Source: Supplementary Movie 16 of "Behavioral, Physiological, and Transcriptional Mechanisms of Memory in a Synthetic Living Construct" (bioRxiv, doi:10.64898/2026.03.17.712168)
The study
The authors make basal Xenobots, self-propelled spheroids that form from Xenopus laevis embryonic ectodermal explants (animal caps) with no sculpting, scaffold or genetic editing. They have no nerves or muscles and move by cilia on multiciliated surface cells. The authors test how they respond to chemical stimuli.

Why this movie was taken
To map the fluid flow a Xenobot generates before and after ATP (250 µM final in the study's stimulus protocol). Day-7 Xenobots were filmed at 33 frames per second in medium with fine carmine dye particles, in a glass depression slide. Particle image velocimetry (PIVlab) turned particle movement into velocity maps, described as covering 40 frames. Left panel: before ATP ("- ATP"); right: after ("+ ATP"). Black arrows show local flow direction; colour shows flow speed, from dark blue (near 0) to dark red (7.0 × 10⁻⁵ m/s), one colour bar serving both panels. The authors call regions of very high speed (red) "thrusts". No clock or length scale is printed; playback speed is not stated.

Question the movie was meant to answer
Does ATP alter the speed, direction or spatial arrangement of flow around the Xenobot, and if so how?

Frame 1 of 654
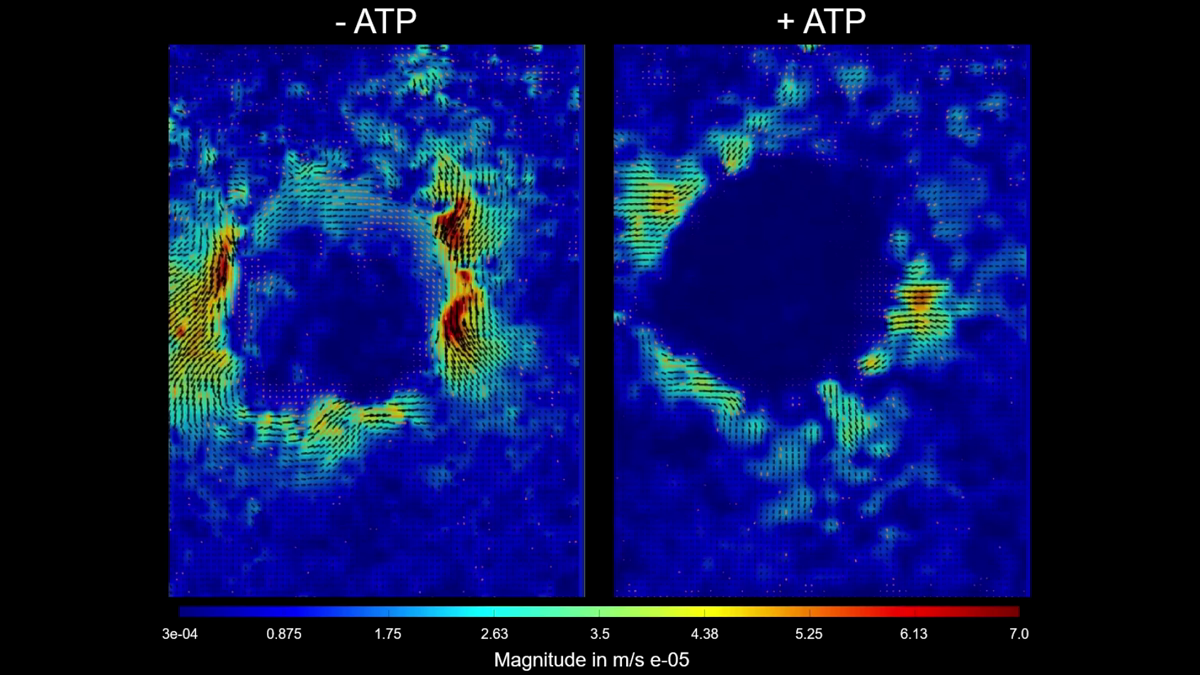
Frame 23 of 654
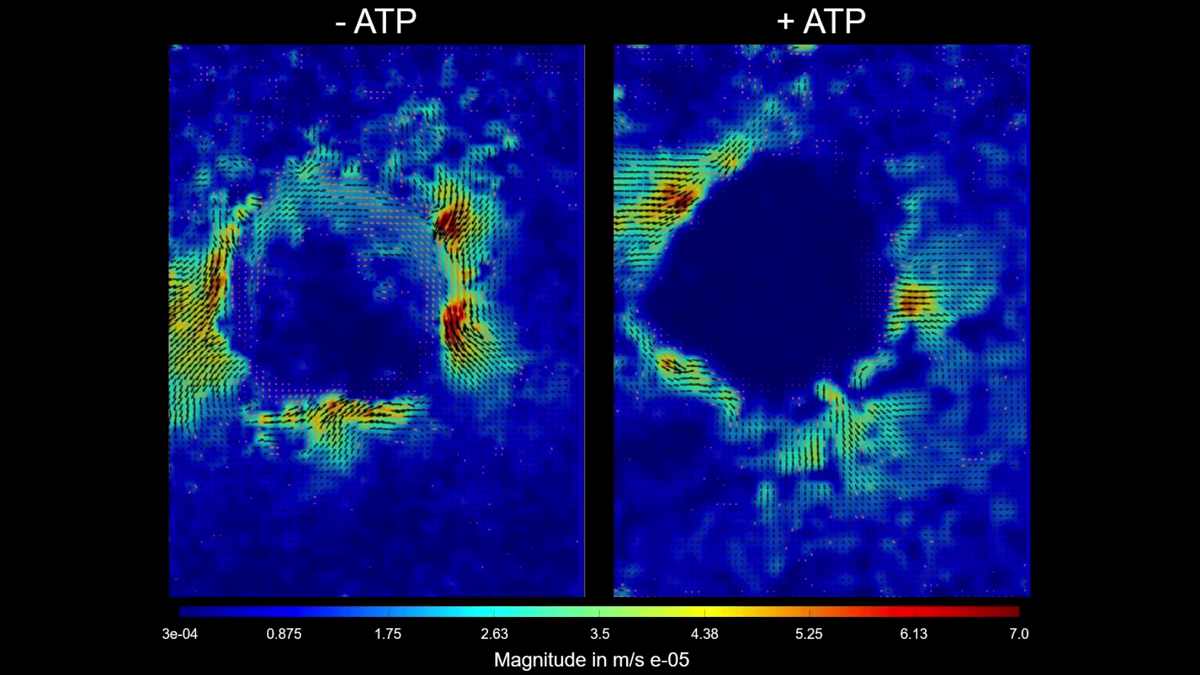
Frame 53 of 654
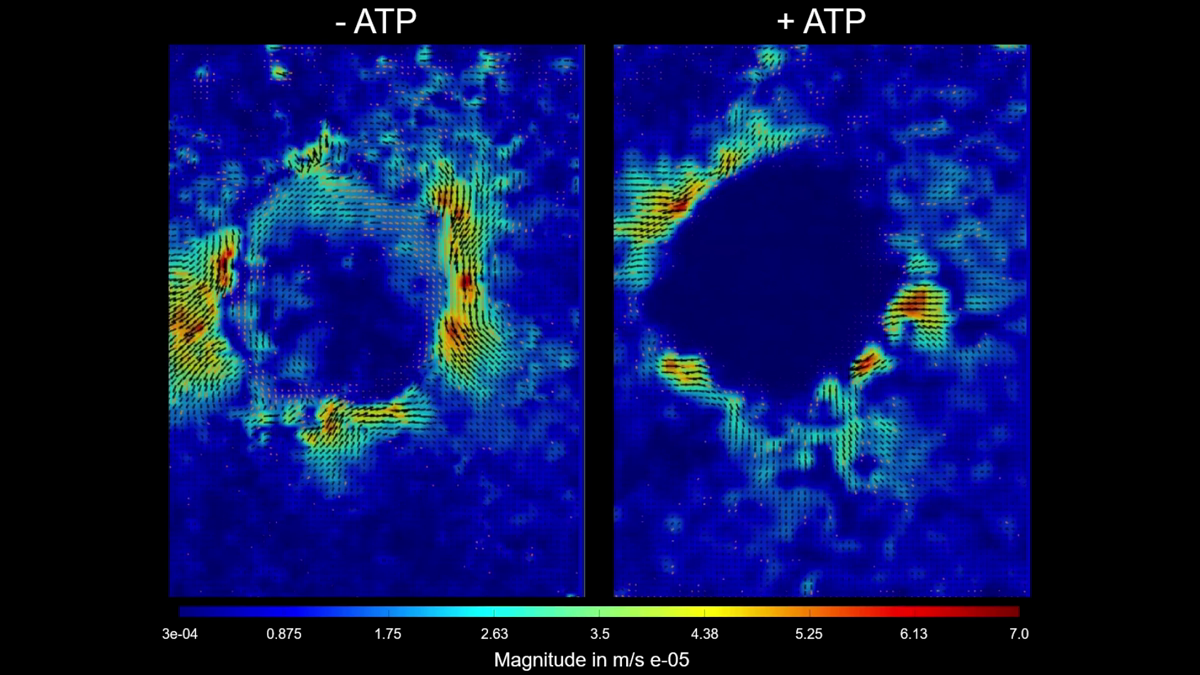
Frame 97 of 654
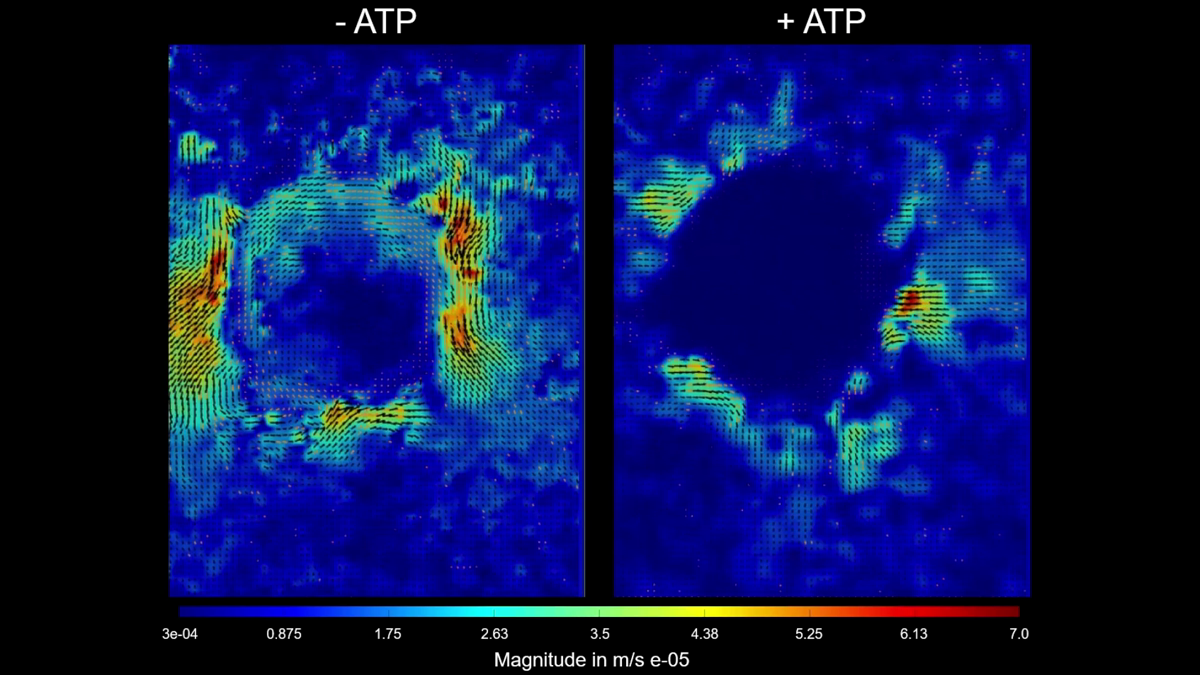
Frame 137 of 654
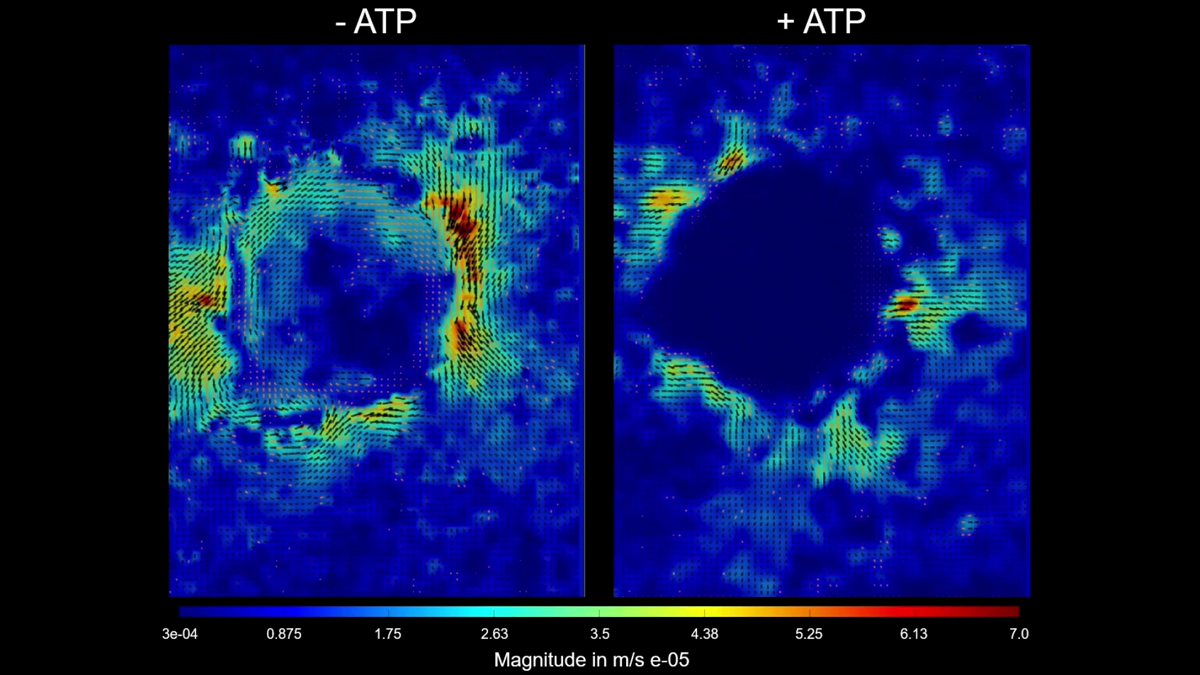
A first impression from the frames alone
The faster flank opposes the turn, so in the body's own frame the left flank is probably the stronger pump. Seen: both flanks drive water downward, about 5 to 6 × 10⁻⁵ m/s on the right and 4 to 5 on the left in the averaged map, while the rim turns clockwise at about 2. A dark, near-zero seam separates the left stream from the rim in many maps and in the average (for example 53, 93, 173, 579). Established: pushing water down on the right gives a counter-clockwise reaction, so the faster right stream should oppose the observed turn. Inference: the right surface moves with its stream and the left surface moves against its stream. Subtracting rim motion leaves a slip of roughly 3 to 4 on the right and 6 to 7 on the left. The lab-frame map would then reverse the ranking of the two pumps, and red thrusts would not directly mark the strongest ciliary drive. This also gives the rotation a driver that the notes leave unresolved.

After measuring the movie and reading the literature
Fastest water jet opposes one Xenobot's turn
In one slowly turning Xenobot, the side with the fastest water jet pushes against the turn, and once the body's own motion is subtracted the slower-looking left side and the underside of the outline move water along the surface faster; whether their cilia really push harder was not tested.

The decisive tests, ciliated-cell density on each flank and flow in other planes, could not be run. The held-body test exists only as a stand-in, the still body after ATP, and it agrees in rank but not in size. The full effect was found in one of three Xenobots measured.

In that Xenobot, seen in Movie 16, water streams past both flanks while the body turns clockwise. The right stream is faster in 37 of 39 maps by peak speed. Arrowheads show it running down, the left stream down and outward, and a third stream rightward below. Pushing water down on the right should turn the body counter-clockwise, so the brightest thrust opposes the turn. This observation stands.

Movie 14 shows the tracer particles themselves. Tracking the outline gave a clockwise turn of 0.31° per frame. The flow pattern turns with the body: early and late profiles match at r=0.97 in body angle, −0.19 in screen angle. In the lab frame tangential flow is +1.22 px/frame on the right and −0.63 on the left; with rigid motion subtracted it is +0.74 and −1.50, in 22 of 22 overlapping windows. The reader's left value was too high because that stream is oblique, and the bottom stream, slipping at −1.23, was missed. In the right jet's peak bin the margin narrows.

After ATP the still body keeps moving water in a similar layout, and the left patch exceeds the right in 8 or 9 of 9 windows. Three results weaken this. The outline fits best at 183°, not at the 36° used, and at 184° the profiles disagree. A sign-flipped control reaches r=0.74. Point by point the profile lies closer to the lab map than to the body-frame map. Mean slip opposing the turn is built into the subtraction and proves nothing.

The spinner shows a partial reversal, its fastest jet already lying on the driving patch; the rotator shows none. I therefore make no claim about Xenobots in general.

The paper gives lab-frame maps only and says the largest thrust guides trajectory; Fig. 3F marks the right stream as major beside a clockwise arrow. That slip sets rotation is established theory; a squirmer study (PMC8860840) computes such motion. What is new is one measured case in which the brightest thrust opposes the turn. Seen: flows, turn and ranking in one plane. Untested: which cilia push harder, and what drives the turn.

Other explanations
1. Slip does not rank ciliary force (unequal ciliated area, depth, wall distance). For: one plane, flow sampled 12-20 px off the surface, no ciliated-cell map. Against: similar rank with a still body after ATP. 30%.
2. Out-of-plane patches or contact with the glass set the turn. For: not imaged; post-ATP mean flow −0.24 without rotation. Against: mean lab flow near zero before ATP, as for a nearly free body. 25% as main driver.
3. PIVlab smoothing or interpolation artefact. For: orange vectors at the left edge. Against: independent tracer PIV without interpolation agrees. 5%.
4. Right jet under-measured because fast. For: sparse valid vectors at long spacing, narrow margin at the peak bin. Against: short-spacing PIV still gives 0.74 vs 1.50 for the patch. 10%.
5. Left flank alone drives the turn. Against: the bottom slips nearly as much. Rejected.

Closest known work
Nearest opened: PMC8860840 (selected passages), a squirmer in a drop whose motion is computed from prescribed surface slip and external force or torque. Same: motion follows from slip. Differs: theory, axisymmetric, no tissue. Also opened: PMC12467051 AggreBots (selected passages), motion linked to geometry and active-cilia distribution; no flow map or slip in the passages read. Abstract only: PMC8187229 (simulated multi-ciliated swimmers), PMC10811512 (Anthrobots), PMC7017328 (Stentor flows). Established knowledge, not tested by search: a torque-free sphere's rotation equals a surface average of slip (Stone and Samuel). Left as new: only the measured case, one Xenobot in which the brightest lab-frame thrust opposes the turn and the flank ranking reverses in the body frame.

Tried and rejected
Tests the claim needs: (1) subtract rigid motion and compare flanks: run, agrees in 1 of 3 Xenobots. (2) Held body: only the ATP half as a stand-in; agrees in rank, not in size, and registration is ambiguous. (3) Ciliated-cell density by flank: cannot be run. (4) Flow in other planes: cannot be run. (5) Mean slip predicting turn rate: close to circular, not counted.
Failed steps: nearest-colour decoding (replaced by hue); threshold outline (replaced by edge tracking); automatic orange-vector count gave zero where such vectors are visible, not used. Contrary results: rotator shows no reversal and its lab circulation is not near zero (−0.13 against rim 0.22; spinner −0.10 against −0.52). Tracer speeds did not fall after ATP in Movie 14 (90th percentile 1.43 before, 1.48 after), unlike the colours in Movie 16; playback rates may differ, so I draw no conclusion.

